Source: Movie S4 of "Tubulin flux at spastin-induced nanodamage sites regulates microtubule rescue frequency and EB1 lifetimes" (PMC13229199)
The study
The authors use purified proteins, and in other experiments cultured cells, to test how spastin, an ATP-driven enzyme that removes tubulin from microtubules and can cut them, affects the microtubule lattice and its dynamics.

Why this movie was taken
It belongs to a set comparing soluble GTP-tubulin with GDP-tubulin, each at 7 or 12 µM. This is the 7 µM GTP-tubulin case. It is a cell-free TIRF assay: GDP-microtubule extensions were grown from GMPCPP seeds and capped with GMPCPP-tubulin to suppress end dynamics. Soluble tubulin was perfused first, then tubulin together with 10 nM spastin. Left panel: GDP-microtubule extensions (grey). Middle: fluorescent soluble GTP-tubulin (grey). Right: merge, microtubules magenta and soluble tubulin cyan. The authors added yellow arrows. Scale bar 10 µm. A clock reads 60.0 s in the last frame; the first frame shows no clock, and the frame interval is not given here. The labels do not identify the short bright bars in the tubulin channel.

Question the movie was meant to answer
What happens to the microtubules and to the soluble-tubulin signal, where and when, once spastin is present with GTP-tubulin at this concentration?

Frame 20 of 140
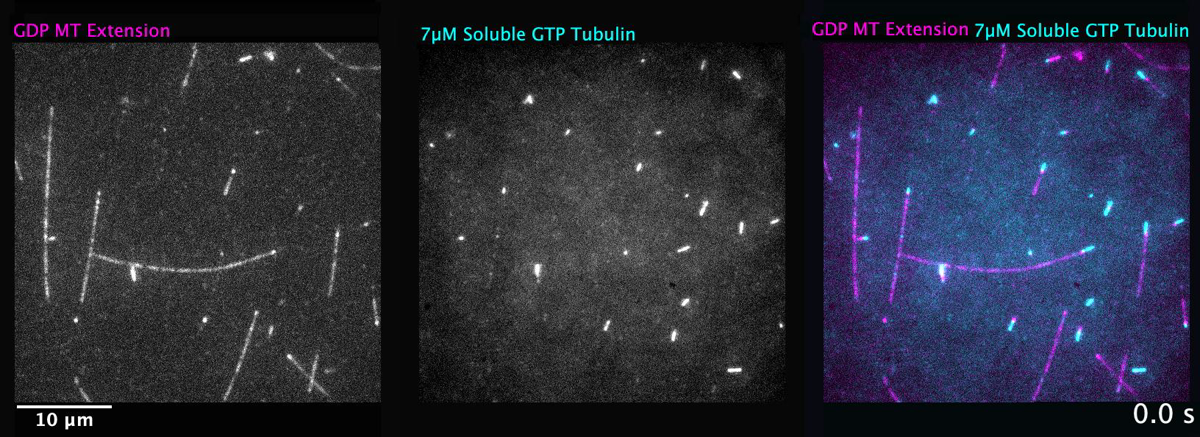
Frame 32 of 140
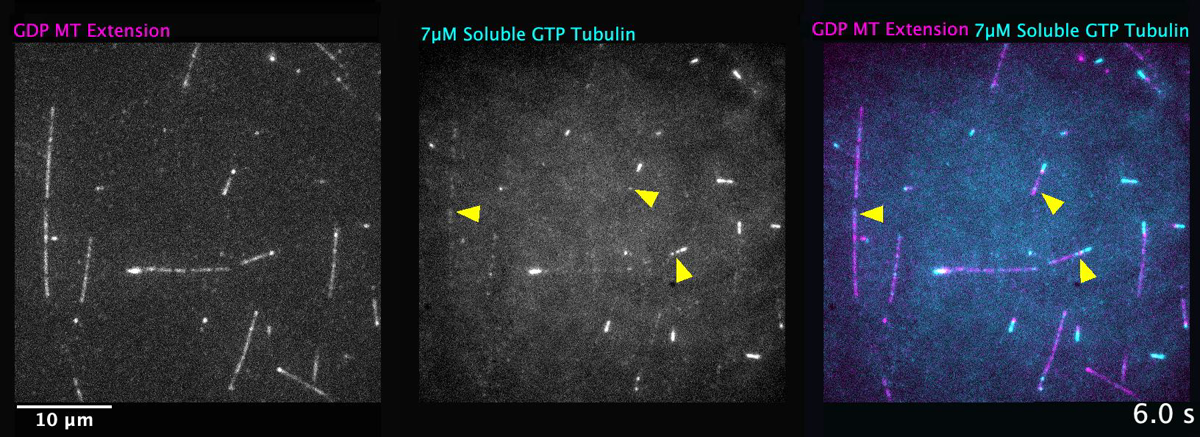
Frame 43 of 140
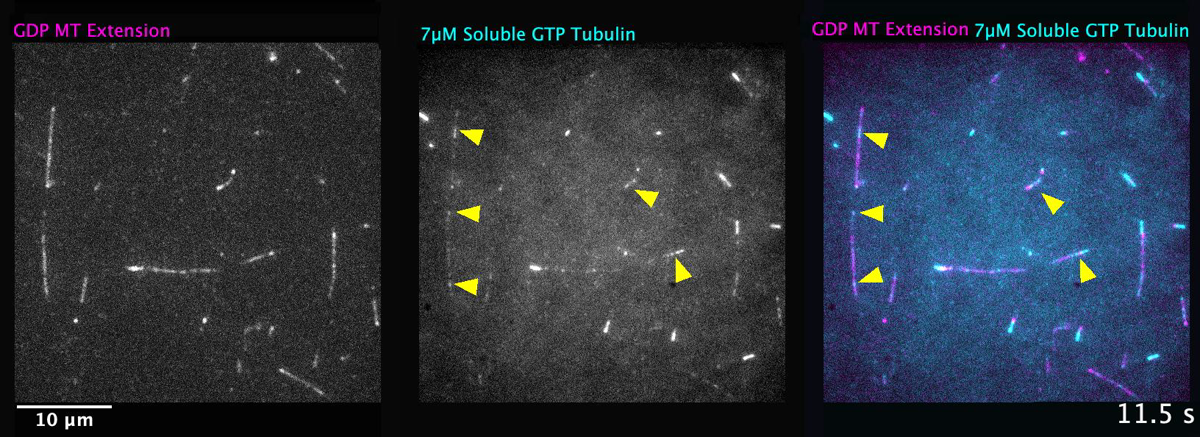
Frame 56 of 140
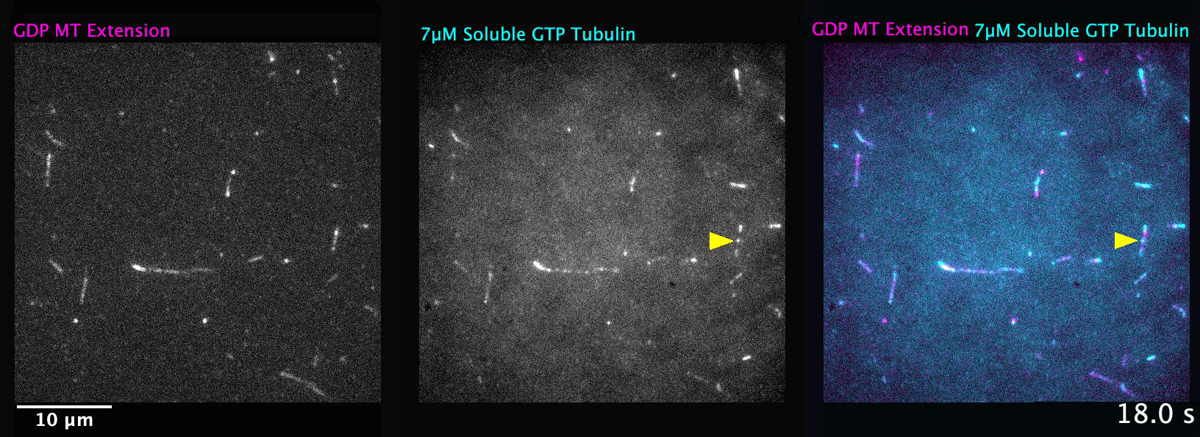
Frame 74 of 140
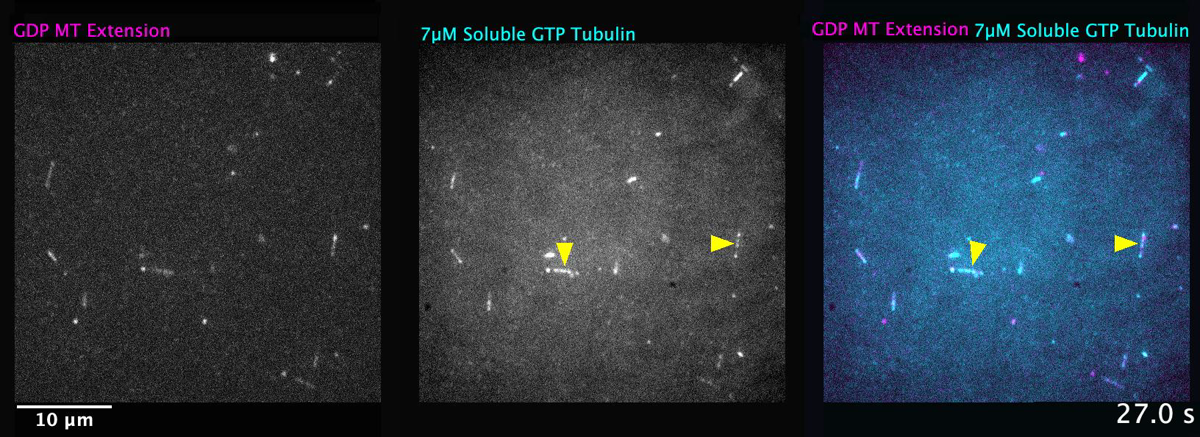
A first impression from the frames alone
Freshly cut ends of GDP lattice stay almost still for many seconds, and the two ends of one cut behave differently. Seen: the gap opens by about 3-4 s. The end on the middle segment then creeps back by roughly 1-2 µm up to 18 s. The facing end on the seed-side piece shifts slightly at first, then stays in nearly the same place from about 11.5 to 22 s, even after its seed portion breaks away. A faint soluble-tubulin spot often sits at this held end. Known: an uncapped GDP end normally shrinks fast, and cutting exposes one plus and one minus end. Inference: incorporated GTP-tubulin, bound spastin or a surface anchor may be acting as a new cap, or the two ends may differ by polarity. The notes describe slow ends on the tall extension; an unequal pair across a single cut is a sharper test.

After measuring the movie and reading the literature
One freshly cut microtubule end stops receding
After spastin cut this microtubule, one new end soon held still under a spot of freshly added GTP-tubulin while the opposite end kept receding in steps, but cut ends can also slow with no visible tubulin added, and the authors already report stabilised plus ends and stable minus ends.

When spastin cuts a microtubule it exposes two bare ends of GDP lattice, one plus and one minus. The first reader noticed that the two ends of one cut behaved differently. I tracked both ends of this cut, and of one cut in the 12 µM GTP movie and two in the 7 µM GDP movie.

The deciding tests for cause, laser cuts without spastin, labelled spastin and marked polarity, cannot be done here. The GDP-tubulin comparison could, and it went partly against the tubulin-cap idea: two of three usable ends slowed to about 3-4 µm/min with no tip tubulin above noise.

The contrast in this movie is real but later than described. Both ends lose about 1.6-1.8 µm of original lattice, and over 2.5-18 s their average speeds are almost equal. The 'still' end lost its 1.6 µm before 12.5 s; over 11.5-22 s it moved at 0.4-0.9 µm/min while its partner moved on in steps.

A spot of new tubulin grows at the held tip from about 3 s. Counted as polymer, this tip moves only about 0.3 µm between 6 and 21 s. The partner retreats fastest when its tip tubulin is undetectable and stalls at 12-16.5 s as tubulin becomes weakly visible, but then moves again with tubulin present. In the 12 µM movie one end holds from 9.5 to 37 s; the other creeps despite tip tubulin, then holds too. Altogether 3 of 4 GTP ends, and 0 of 3 GDP ends, hold below 1 µm/min for 10 s or more. That is seen; that the tubulin causes the hold is untested, and a still end also has longer to collect label. I put it at about 45%.

Polarity is an equal rival. Seeds carry no far-red label, so the bright spot with a cyan bar beyond it is probably the GMPCPP cap, not a seed; the held end would then be the minus end, which is expected to be stable. An anchor is less likely, as the only lasting spot nearby is 0.7 µm away, though an unlabelled one remains possible. Passive spastin binding may explain the general slowness.

The source paper already reports tubulin-dependent stability of new plus ends, stable minus ends and slower depolymerisation. Its figures of this assay, Fig. 1 and S1, plot only incorporation. What is left is an illustrative time course of a known behaviour. The useful test is tip tubulin against retreat for every cut with polarity marked.

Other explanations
1) Polarity, cut minus ends being stable (about 50% that it contributes; compatible with repair). For: the paper reports stable minus ends at every tubulin level; seeds carry no far-red label, so the bright far-red end spot with a cyan bar beyond it looks like the GMPCPP cap with new growth, making the held end the minus end and the first reader's 'seed' the cap. It also fits an unequal pair in GDP-tubulin. Against: if the cyan bar at the top of the S2 microtubule is also its plus-end cap, the end that holds first in S2 is the plus end; but the tubulin signal at that top was weak in my trace (5 grey levels), so this objection is weak. Polarity is unlabelled. 2) Passive spastin binding (30-40% as contributor to slowness): the paper finds no significant ATP versus ATPγS difference in depolymerisation rate at 7 µM, both slower than no enzyme. Could explain the slowing in S3; does not readily explain unequal ends. Spastin is unlabelled, untested here. 3) Surface anchor (15-20%): the tip stays while the rest swings away, but the only persistent nearby far-red spot is about 0.7 µm from the tip, (242,255) against (244,261); an unlabelled anchor is not excluded. 4) Sliding or bending instead of subunit loss (10%, early shift): lattice speckles stay put. 5) Bleaching or threshold artefact (5%): same at three thresholds.

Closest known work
Nearest opened paper: PMC13229199 (the source). Same: spastin; tubulin-dependent stability of new plus ends, tubulin-independent minus-end stability, slower depolymerisation. Different: end stability scored as percentages on dynamic microtubules at 20 nM spastin, with EB1. Left as new: only a two-ended time course for one cut (plus one in S2), showing a tubulin-marked tip over retreated old lattice. Refs 16, 26, 48, 49 (earlier spastin work, Kuo et al., laser cutting) are known only as cited in the source; two ids tried from memory (PMC6510489, PMC6431158) were not in the open collection and their identity was not verified. PMC7280784 (CLASP repair, abstract opening only, a check, not opened): fresh GTP-tubulin islands can inhibit disassembly, different protein. Other searches (23-25, 28, 29, 33, 36) gave nothing closer in titles and openings.

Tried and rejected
A persistent far-red spot seemed in the kymograph to sit at the held end; in 2D it is 0.7 µm off, so it does not support an anchor. A fast/slow pair from the start: rejected, average speeds over 2.5-18 s are nearly equal. Tip tubulin as a requirement for slowing: rejected by the GDP movie. The 'seed' label is doubtful. Tracks of the tall extension and S1 jumped between gaps and were not used. The left end of the S3 mid cut lies beside a bright aggregate and was excluded. In a check the S2 and S4 edges jump at some frames; checks are used for positions. Panel registration checked for S4 and S2; S3 by panel edges only (405 px). A check failed.

